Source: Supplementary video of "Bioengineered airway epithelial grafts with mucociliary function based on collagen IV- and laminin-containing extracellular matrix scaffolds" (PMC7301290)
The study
The authors grow primary human bronchial epithelial cells on different matrix proteins and scaffolds, and test how the matrix affects attachment, growth and differentiation, with a view to making airway lining grafts.

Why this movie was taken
It examines the live surface of one engineered graft. Bronchial epithelial cells and human lung fibroblasts were seeded together on decellularised human dermis (skin with its epidermis and cells removed), kept submerged for 7 days, then cultured with the top exposed to air (air-liquid interface) for three weeks. The view is top-down, a single greyscale panel; no fluorescent marker is described for this imaging. The methods give an inverted microscope, 40x objective with 1.5x magnifier, and high-speed recording at 250 or 500 frames per second; which rate applies here, and the playback speed, are not stated. The file has 512 frames. No clock is printed. A black scale bar is at lower right, its length not given.

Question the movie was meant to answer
Is there any ciliary movement at the surface of the culture, and if so, where and with what pattern?

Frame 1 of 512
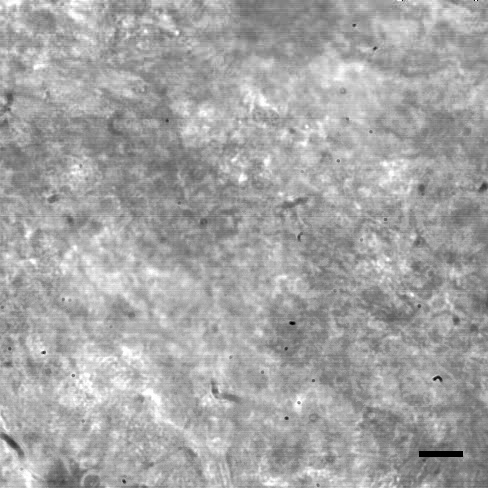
This graft is an attempt to rebuild airway lining on a borrowed scaffold. Bronchial epithelial cells sit on decellularised dermis, a dense collagen matrix, with lung fibroblasts that can remodel the matrix and send growth signals to the epithelium. In other airway cultures, exposure to air drives basal cells to become secretory and multiciliated cells over about three to four weeks. Each multiciliated cell carries a few hundred motile cilia, whose dynein motors use ATP to slide microtubules and bend the shaft, typically around 10 beats per second when warm. Coordinated beating moves mucus. High-speed recording can sample many points within each beat, so this movie tests whether the graft has reached that working state, and where.

In this frame, the thick, unstained tissue scatters light into uneven mottling, with no clear epithelial borders. Wavy strands near the lower edge are probably dermal collagen, seen through or between the cells. The close-up region has finely granular patches that could be ciliary tufts viewed end-on, but microvilli, mucus or matrix could look the same. The sharp dark specks may be dirt in the optics, so they are not evidence of cells. Whether any cilia are beating cannot be judged from one frame; rapid, repeated, local flicker would be the sign.

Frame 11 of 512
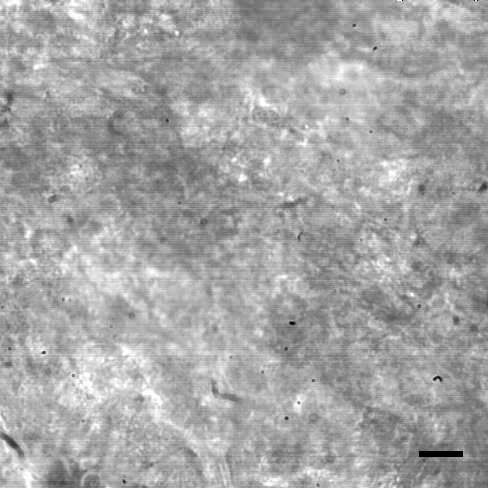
Cilia are already beating on much of this graft. Over these ten frames the fine texture changes well beyond the camera's line noise in separate, roughly cell-sized patches. The strongest is the granular patch at lower left; others lie at the upper edge left of centre, near the left edge, and across the granular area above and right of centre. Dynein bending many shafts on each multiciliated cell would change how light scatters in just this local way. The probable collagen strands and dark specks keep their places, so tissue drift or contraction cannot explain it. The darker area near the centre is much quieter and shows what the noise alone looks like.

The texture around the dark elongated body at the upper centre also shifts, but it is one of the weaker sites. At 250-500 frames per second, with each file frame one recorded frame, only 20-40 ms pass. That is less than half of a 10-per-second beat, so no rhythm can be read yet.

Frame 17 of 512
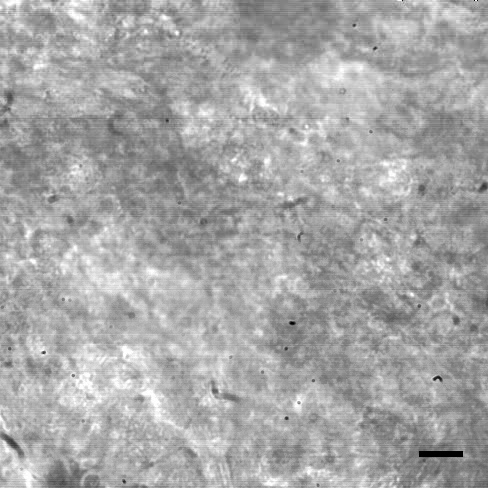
Cilia on the bright granular patch at lower left swing into a shared lean. Bright grains shift and regroup, and by the end short, parallel oblique streaks lie where there was mottling, while the probable collagen strand and nearby specks stay in place. Neighbouring shafts bent the same way by dynein would produce such streaks; drifting mucus or a change of focus would not pick out one patch at this speed.

The same kind of motion runs elsewhere at once. In the patch at the upper edge left of centre, small dark dots come and go along a slanting band, and dots like those of about frame 3 are back by about frame 15. That is the first sign of a repeat, roughly 24-48 ms apart if the camera ran at 250-500 frames per second. This interval itself lasts only 12-24 ms, about half a beat at that pace, so each patch shows a partial stroke. Stroke direction cannot be read, because effective and recovery strokes look alike from above.

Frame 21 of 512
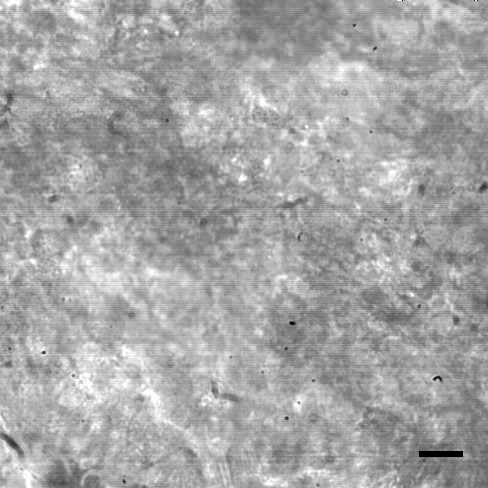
Cilia on the lower-left patch swing out of their shared lean: the short, parallel oblique streaks break up into irregular grains by the end, while the collagen-like strand keeps its position. At 250-500 frames per second only 8-16 ms pass, about a third of a beat if the dots seen returning at the upper edge mark one cycle. This is therefore one phase of a stroke. The other active patches keep changing too, so beating is not confined to this site.

A small round particle in the smoother upper-right region shifts down and to the right by about a twentieth of a scale-bar length, while a nearby speck stays fixed. It is therefore probably suspended in the surface fluid or mucus. A jump this large in so short a time would suit fluid pushed by a beating stroke nearby, but back-and-forth rocking at the beat rate would be needed to separate that from passive drift.

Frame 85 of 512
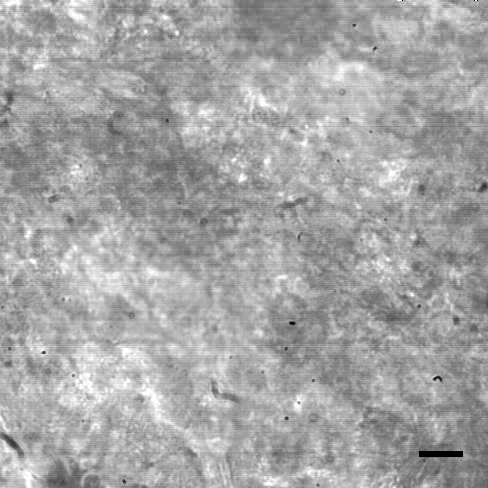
Multiciliated cells in many patches now show a steady, repeating beat. Over these 64 frames the texture in each active patch returns to nearly the same pattern several times: about every 13 frames in the body of the lower-left patch, every 12 at its upper margin and at the upper edge, every 15-16 toward the lower-left patch's inner end, and every 17 near the left edge. Cycling dynein-driven bending does this; mucus shifting over the surface would not keep time. The darker central area shows almost no such return, so the rhythm is not camera flicker.

The interval lasts about 130-260 ms, so each patch beats roughly four to five times. At 250 frames per second the rates are about 15-21 beats per second, near the range for warm human airway cultures (5-17 in PMC12193728); at 500 they would be twice that, which looks too fast. Adjacent patches beat at different rates, so they cannot stay in a fixed phase and no wave can cross the surface.

The suspended particle wobbles and ends slightly to the left, without directed travel.

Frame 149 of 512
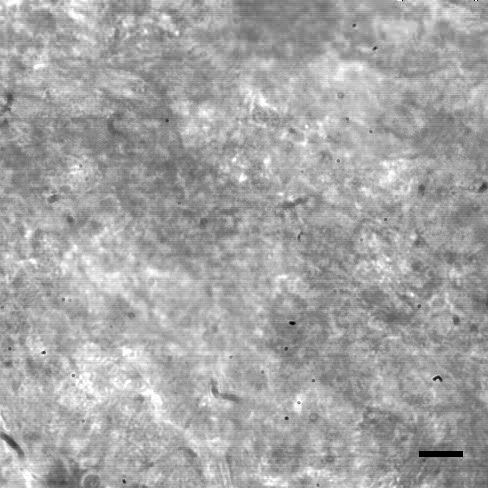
Cilia keep beating at steady rates, and at the lower-left patch at least two neighbouring cells can be told apart by their timing. Just above the patch's upper margin, thin dark streaks appear at about frames 102, 114 and 126, so one tuft cycles every 12 frames. In the body of the patch, grains and short oblique streaks alternate about every 13.5 frames. Such close but unequal rates make the two tufts slide in and out of step, which explains why different textures appear side by side. The collagen-like strand keeps its position, so the movement belongs to the surface above it.

The patch near the left edge, where faint parallel streaks come and go, repeats about every 17 frames and is clearly ciliated. About 130-260 ms pass, roughly four to five beats for most patches; at 250 frames per second the rates are about 15-21 beats per second.

The suspended particle wobbles and moves on balance slightly down and left, by about a sixteenth of a scale-bar length, with no sustained transport. Surface darker than its surroundings near the centre stays quiet.

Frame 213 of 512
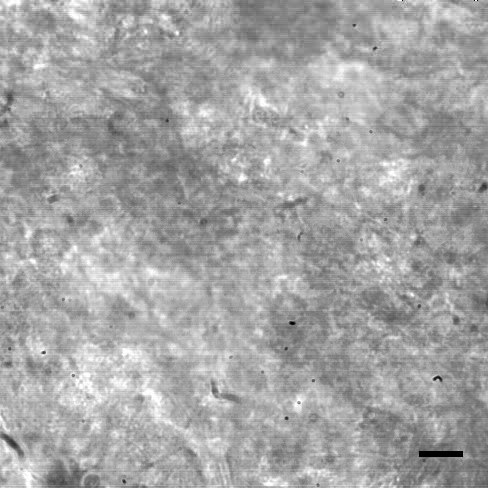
Cilia beat across the whole lower-left patch, not just along its upper margin. The margin's bright beads give way to oblique streaks and return, while the body of the patch repeats every 13-14 frames. The surface at the upper end of the collagen-like strand repeats every 12 or so. The coarse bright grains keep their positions but flicker faintly, about every 12 frames. Several multiciliated cells, each with its own rate, would explain this; drifting mucus would not restore the same textures on time.

About 130-260 ms pass, so a single return of the beads between widely spaced moments is not one beat: the margin completes about five. At 250 frames per second this is about 20 beats per second there, and about 14-15 at the slower patch near the left edge and around the dark hooked body at upper left, which also beats regularly.

The suspended particle has almost no net movement. It jitters by a few hundredths of a scale-bar length, so beating may shake the fluid without carrying it in one direction. The darker central area stays quiet.

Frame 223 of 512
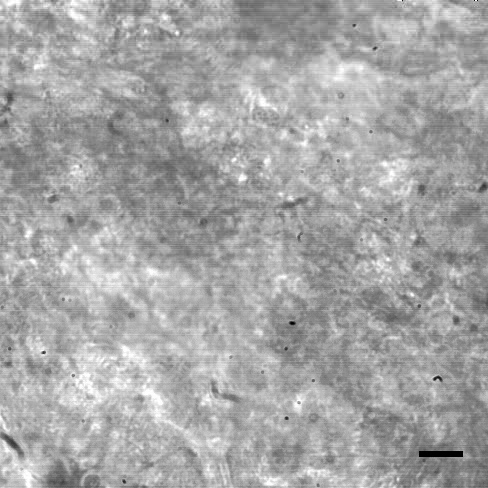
Cilia on the lower-left patch pass through most of one beat. Dark mottling at the upper margin gathers into a short row of bright beads by mid-interval, and the beads then lean out into short oblique streaks. Just above, thin dark streaks form and curve as the neighbouring tuft, on its slightly faster cycle, makes its own sweep. From above, upright shafts might scatter as points and bent shafts as lines, though that match is a guess. The different timing of the two tufts means that beads and streaks need not follow one fixed order when the patch is viewed as a whole.

At 250-500 frames per second the interval lasts 20-40 ms, about four-fifths of a beat at this margin. The collagen-like strand keeps its place, and the other patches, including those at the upper edge and near the left edge, remain as active as before. The suspended particle shifts only by a small wobble, so local beating still produces no visible directed transport.

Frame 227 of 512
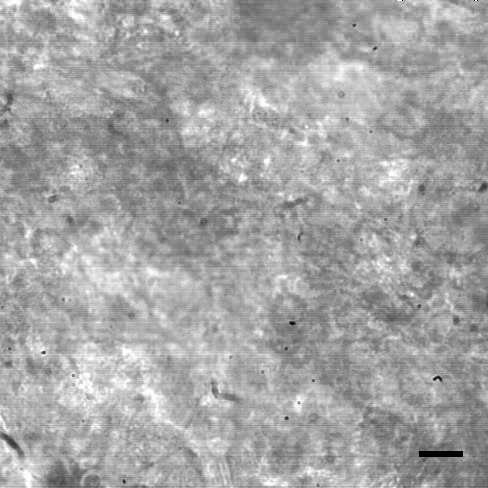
Cilia at the upper margin of the lower-left patch leave the bent posture reached in the last interval. The short oblique streaks and the dark curved streaks above them lose definition, leaving a smoother, mottled surface, while the collagen-like strand keeps its place. With a beat of 12-13 frames here, four frames cover about a third of a cycle, or 8-16 ms at 250-500 frames per second, so this is one phase of a beat that has already repeated many times. It does not show which part is the effective stroke.

Farther toward the upper left, the surface around the dark hooked body changes as well. This site has been repeating about every 18 frames, the slowest clear rhythm of the larger patches, so a ciliated cell there is likely even though its contrast is low. The suspended particle barely moves. The darker area near the centre remains the main quiet region.

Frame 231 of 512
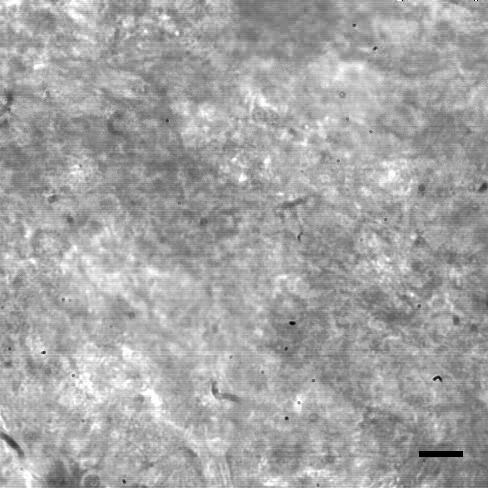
Cilia on the lower-left patch move through another third of a beat. Irregular bright texture at the upper margin condenses into a compact spot, the middle of the patch breaks into finer grains, and the surface at the upper end of the collagen-like strand brightens. The strand's course does not shift. That upper end has its own regular cycle of about 12 frames, so a ciliated cell probably sweeps over it and redirects the light; movement of the matrix is not needed.

To the right of centre, the granular patch changes only weakly. The surface immediately beside it, toward the centre, carries the fastest clear rhythm, about one beat every 10 frames, so cilia of a neighbouring cell may cause the change. With unequal rates at these sites, similar timing within one short interval would be coincidence and not coordination.

At 250-500 frames per second, 8-16 ms pass. The suspended particle edges about a fiftieth of a scale-bar length to the right, which is within its usual to-and-fro wobble.

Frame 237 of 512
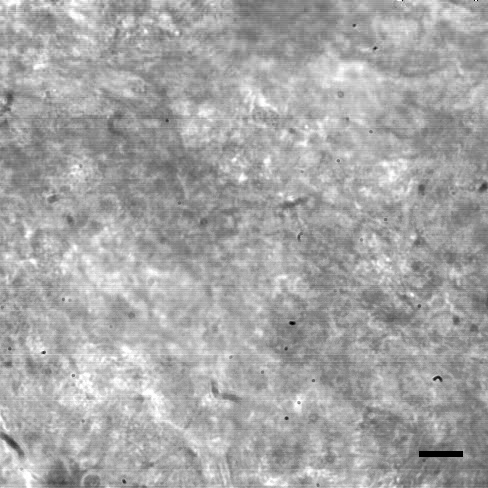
Cilia on the lower-left patch change posture again. The compact bright spot at the upper margin opens into a broader cluster of grains, thin dark streaks form above it, and the surface at the upper end of the collagen-like strand loosens into a finer mesh while the strand keeps its course. This is the next half beat of tufts that cycle every 12-13 frames. A change of focus or fluid height shared by all sites is unlikely, because the quiet central area does not follow and each patch continues on its own period.

The weaker patch to the right of centre also loosens, probably driven by the fast beating beside it. Around the dark hooked body, the surface continues its slower cycle of about 18 frames.

At 250-500 frames per second, 12-24 ms pass. The suspended particle slips back leftward, undoing its last shift, so it is rocking rather than being carried. Its ring fades, perhaps because it also moves slightly in depth.

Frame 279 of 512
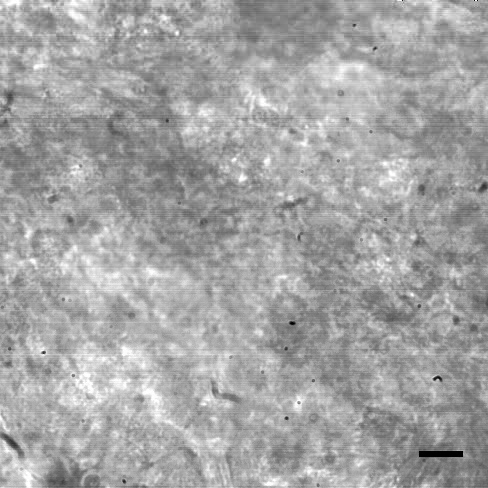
Cilia at the lower-left patch complete about three beats. Oblique streaks, curved streaks and beads recur in the body of the patch every 13-14 frames, while the thin dark streaks just above its upper margin return about every 12. Each return of the dark streaks is a full beat of that tuft; the mixture of textures comes from neighbours running at slightly different rates. The collagen-like strand keeps its position, which again favours bending shafts.

Other patches keep their own time: about 12 frames at the upper edge, 13 above and right of centre, 17 near the left edge, and 10 just right of centre. The upper-centre streaks repeat less cleanly, probably because several rhythms overlap there. The interval lasts about 85-170 ms; at 250 frames per second these rates are about 15-25 beats per second.

The suspended particle now rocks about every 12 frames, by a few hundredths of a scale-bar length, with little net travel. Rocking at the period of nearby cilia suggests that their strokes shake the surrounding fluid, but there is no sign of one-way transport.

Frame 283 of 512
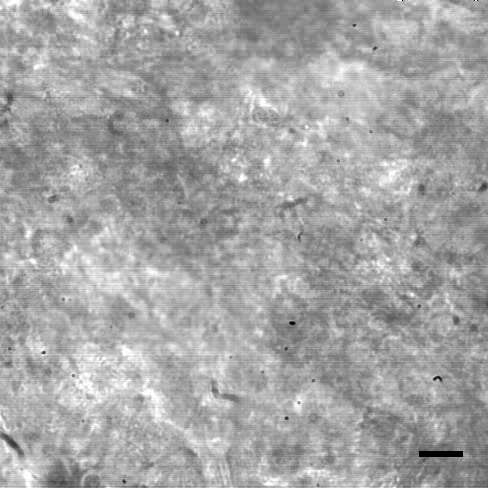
Cilia at the upper margin of the lower-left patch sweep through another brief posture. A short dark streak forms above the bright margin beside the brightest spot, and by the end finer, wavy mottling covers the patch. The collagen-like strand keeps its place, so this is local bending and not tissue movement. The dark streaks above the margin have been recurring every 12 frames, so these four frames, 8-16 ms at 250-500 frames per second, show about a third of one beat. The tuft in the body of the patch is at a different point of its slightly slower cycle, which is why no bead row comes first.

At the upper edge left of centre, dots and short streaks along the slanting band also rearrange within these frames, as one step of the beat there. The suspended particle hardly moves. The darker central surface, with its faint curved line, is among the quietest parts of the field.

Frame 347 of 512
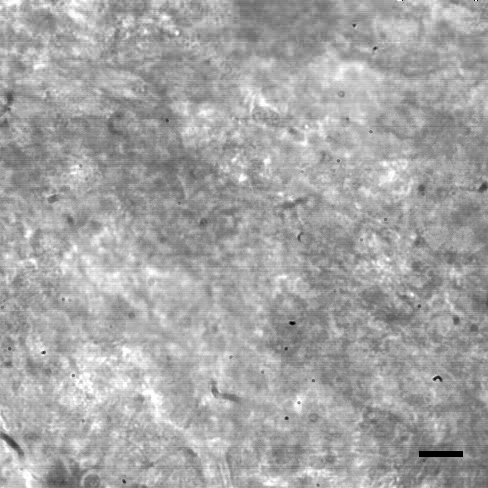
Cilia at the lower-left patch beat about five times in this interval. Beads, short oblique streaks and mottling recur in the body of the patch every 13-14 frames, and the tuft just above its upper margin cycles every 12. The collagen-like strand keeps its position. Because several beats pass, beads seen early and again late are not one cycle apart; the repeat measured through all the frames is much shorter.

Near the left edge, the fine parallel streaks that appear, fade and return belong to a slower rhythm of about 17 frames. The patch at the upper edge runs at about 12, the one above and right of centre at about 13, and the one just right of centre at 10. Each keeps its earlier pace, so beating is stable but not shared: neighbouring patches differ in rate and cannot form a common wave.

About 130-260 ms pass, giving about 15-25 beats per second at the slower of the two possible camera rates. The suspended particle shakes within a few hundredths of a scale-bar length and has little net travel.

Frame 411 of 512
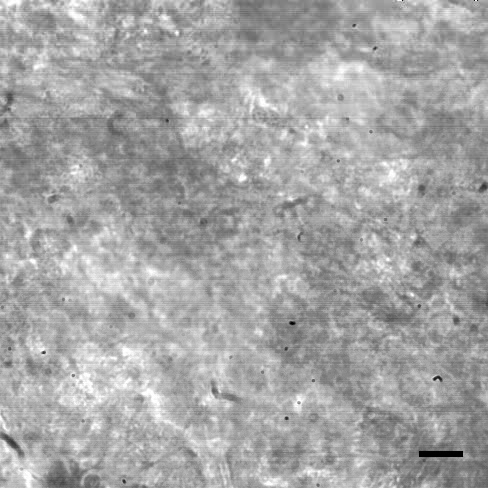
Cilia continue to beat at unchanged rates, but the granular patch to the right of centre is one of the weaker places. Its bright grains regroup between short oblique streaks and rounder beads with only a faint rhythm, about once every 9-10 frames. The surface just beside it, toward the centre, beats clearly every 10 frames, so the faint change may be its cilia reaching over, or scattered light from them. The branched bright line and dark bodies keep their places.

The stronger patches carry on: 12 frames at the lower-left margin and upper edge, 13-14 in the body of the lower-left patch, 17 near the left edge. About 130-260 ms pass, or roughly four to five beats for most of them.

The suspended particle moves toward the lower edge by about a fifteenth of a scale-bar length and loses its clear ring, as if changing depth. Averaged over the small shake, this is a real slow drift of the surface fluid. Its speed is far below that of the strokes around it, and nothing shows which cells, if any, drive it.

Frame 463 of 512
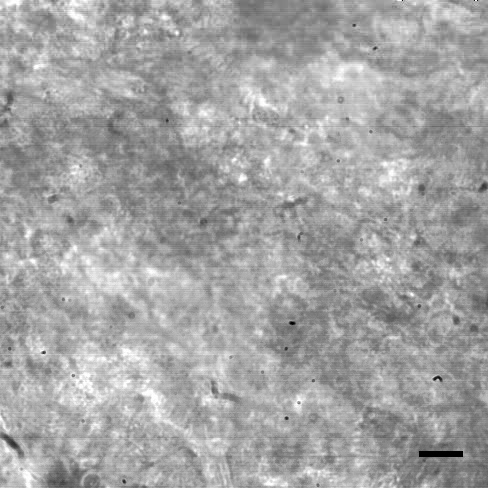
Cilia on the lower-left patch complete about four beats. Between the coarse grain cluster and the collagen-like strand, the surface turns grainy with dark gaps, smooths and draws into short oblique streaks again and again, about every 13-14 frames, while the tuft above the upper margin repeats every 12 and the inner end of the patch every 16. The cluster and strand keep their places. The return of streaks after so few frames is an ordinary cycle at these rates, so it does not require both strokes of one beat to make streaks.

The interval lasts about 105-210 ms. At 250 frames per second the three parts of this patch beat at about 16-21 times per second, fast but plausible for warm airway cilia; at 500 they would exceed 30.

The other patches hold their separate rhythms, and only the dark areas near the centre and at the top of the field are quiet. The suspended particle drifts slightly further toward the lower edge and regains its ring, still without sustained transport.

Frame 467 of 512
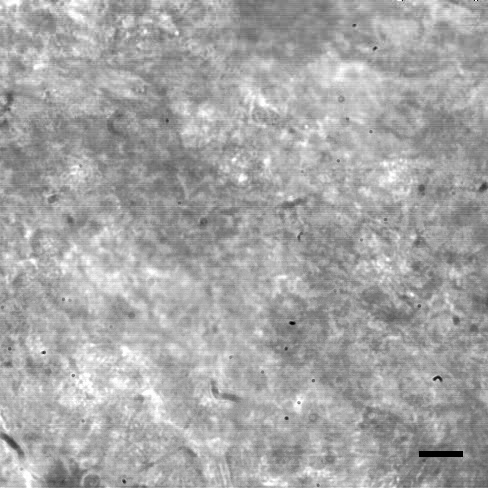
Cilia at the upper margin of the lower-left patch swing into a shared lean. Soft mottling first gives way to fine, dark, nearly horizontal streaks just above the margin, where the neighbouring tuft makes its own sweep. By the end a short row of parallel oblique streaks lies beside the brightest spot, which has become more compact. Dynein bending neighbouring shafts in the same direction would line them up like this. The coarse grain cluster and collagen-like strand keep their places.

Four frames, 8-16 ms at 250-500 frames per second, are about a third of the 12-13-frame beats here, and this posture has returned at that pace throughout. Stroke direction remains unreadable, because it is not clear which lean belongs to the effective stroke. The suspended particle hardly moves. Cilia at the other active patches keep changing posture too, while the dark central area stays quiet, so this stroke is one of many going on at once.

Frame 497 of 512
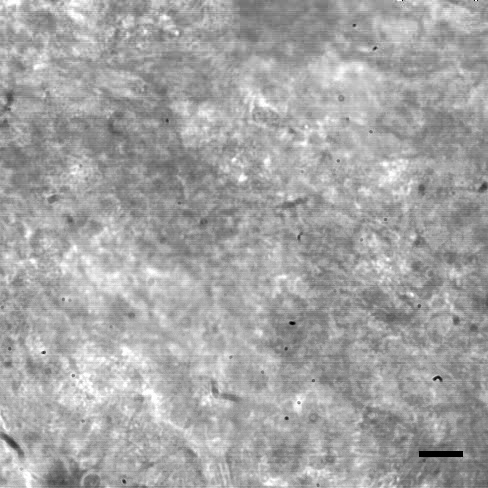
Cilia at the lower-left patch leave the shared lean of the last note and go on through two more beats. The oblique row breaks up, short streaks and beads come back, and the interval ends in soft mottling; dark streaks above the upper margin also return. The body of the patch repeats every 13-14 frames and the tuft above its margin every 12, while the coarse grain cluster and collagen-like strand keep their places. About 60-120 ms pass at 250-500 frames per second.

The upper left holds beating cells as well. The surface around the dark hooked body repeats about every 18 frames, and a patch nearer the left edge every 14-15, so the varying sharpness there is probably ciliary. The rounded granular area just below them has almost no rhythm and gives no good evidence of cilia.

The suspended particle rocks about every 13 frames by a few hundredths of a scale-bar length and stays almost in place on average. Nearby strokes probably shake the fluid around it without carrying it away.

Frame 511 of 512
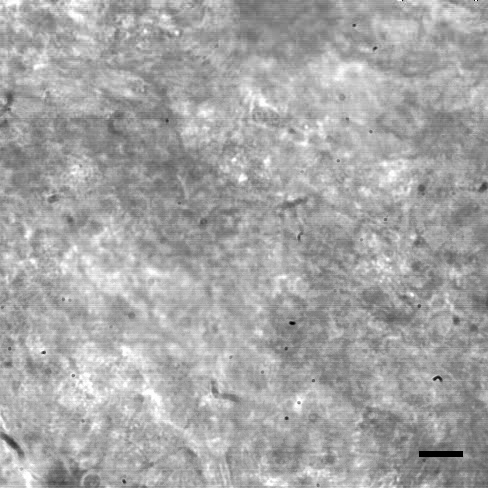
Cilia at the upper margin of the lower-left patch swing through another lean and out again. Soft mottling sharpens into short, parallel oblique streaks beside the brightest spot, these round up into a beaded row, and by the end the row has softened. At 250-500 frames per second, 28-56 ms pass, about one full beat of this patch. Here streaks come before beads, but the order depends only on where in the cycle the interval starts and on the neighbouring tuft's different rate. The coarse grain cluster and collagen-like strand keep their places.

Overall, the graft carries many beating cells. Most of the surface shows a regular rhythm in cell-sized patches, with about 10 to 20 frames per beat, and each patch has held its own rate from start to end. The quiet exceptions are mainly the dark areas near the centre and at the top. The suspended particle barely moves in this interval: the cilia are active and probably shake the fluid, but coordination across the surface and one-way transport are not shown.

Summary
In this graft, bronchial epithelial cells grow with fibroblasts on decellularised dermis, where air exposure should favour multiciliated cells. Many such cells are beating. All 512 frames differ, so at 250-500 frames per second the movie covers about 1-2 s: enough to show beating, not differentiation.

Cell-sized patches over most of the field repeat their fine texture regularly, from the first frames to the last. The strongest motion is on the lower-left granular patch and at the upper edge left of centre. Others lie near the left edge, around the dark hooked body, and above, below and right of centre. The darker areas near the centre and at the top are largely quiet. The collagen-like strand and dark specks keep their positions, which favours bending shafts over tissue movement. A suspended particle rocks slightly and ends about a seventh of a scale-bar length nearer the lower edge, without sustained transport.

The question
Yes, there is ciliary movement, and it is widespread. About half of small surface elements carry a clear rhythm of their own, and about four-fifths do when neighbours are pooled; scattered and out-of-focus light may enlarge these figures. The same test finds almost nothing when the frames are put in random order.

The pattern is a mosaic. Most patches take about 10-20 frames per beat: about 10 just right of centre, 12 at the upper edge and the lower-left margin, 13-14 in the lower-left body, 17 near the left edge and 18 around the hooked body. At 250 frames per second this is about 12-25 beats per second; at 500 it would be 25-50. Human nasal cultures at 37 °C gave 5-17 (PMC12193728), so 250 is more likely, but the recording rate is not stated. Each patch keeps the same rate in the first and second halves. Neighbours at different rates cannot hold a fixed phase, so there is no field-wide wave. Effective and recovery strokes are not separated.

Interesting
1. Neighbouring patches beat steadily but at rates differing up to about twofold. Cells may differ in maturity, cilium length or mucus load. I am confident of the mosaic, not the cause. Mapping rate cell by cell over later weeks, followed by staining for acetylated tubulin and mucins, would test whether rates converge as the graft matures.

2. Texture in the left-edge and upper-edge patches moves toward the right, while in patches right of centre it moves mostly the other way. Cells may be poorly aligned on this matrix, but a recovery stroke or a wave within one patch could give the same sign. Confidence is low. Staining basal feet for cell polarity, or side-view imaging of the stroke, would test it.

3. The suspended particle shakes by a few hundredths of a scale-bar length, at times about every 12-13 frames (clearest in frames 213-279), near the beat period of several patches, yet hardly travels. Beating probably shakes the fluid without net flow, because strokes are unaligned or mucus damps them. In human bronchi, transport was faster where metachronal waves were present (PMC11444503). Confidence is moderate for the shaking and low for the cause. Tracking many beads before and after washing away mucus, with arrested cilia as a control, would test this.

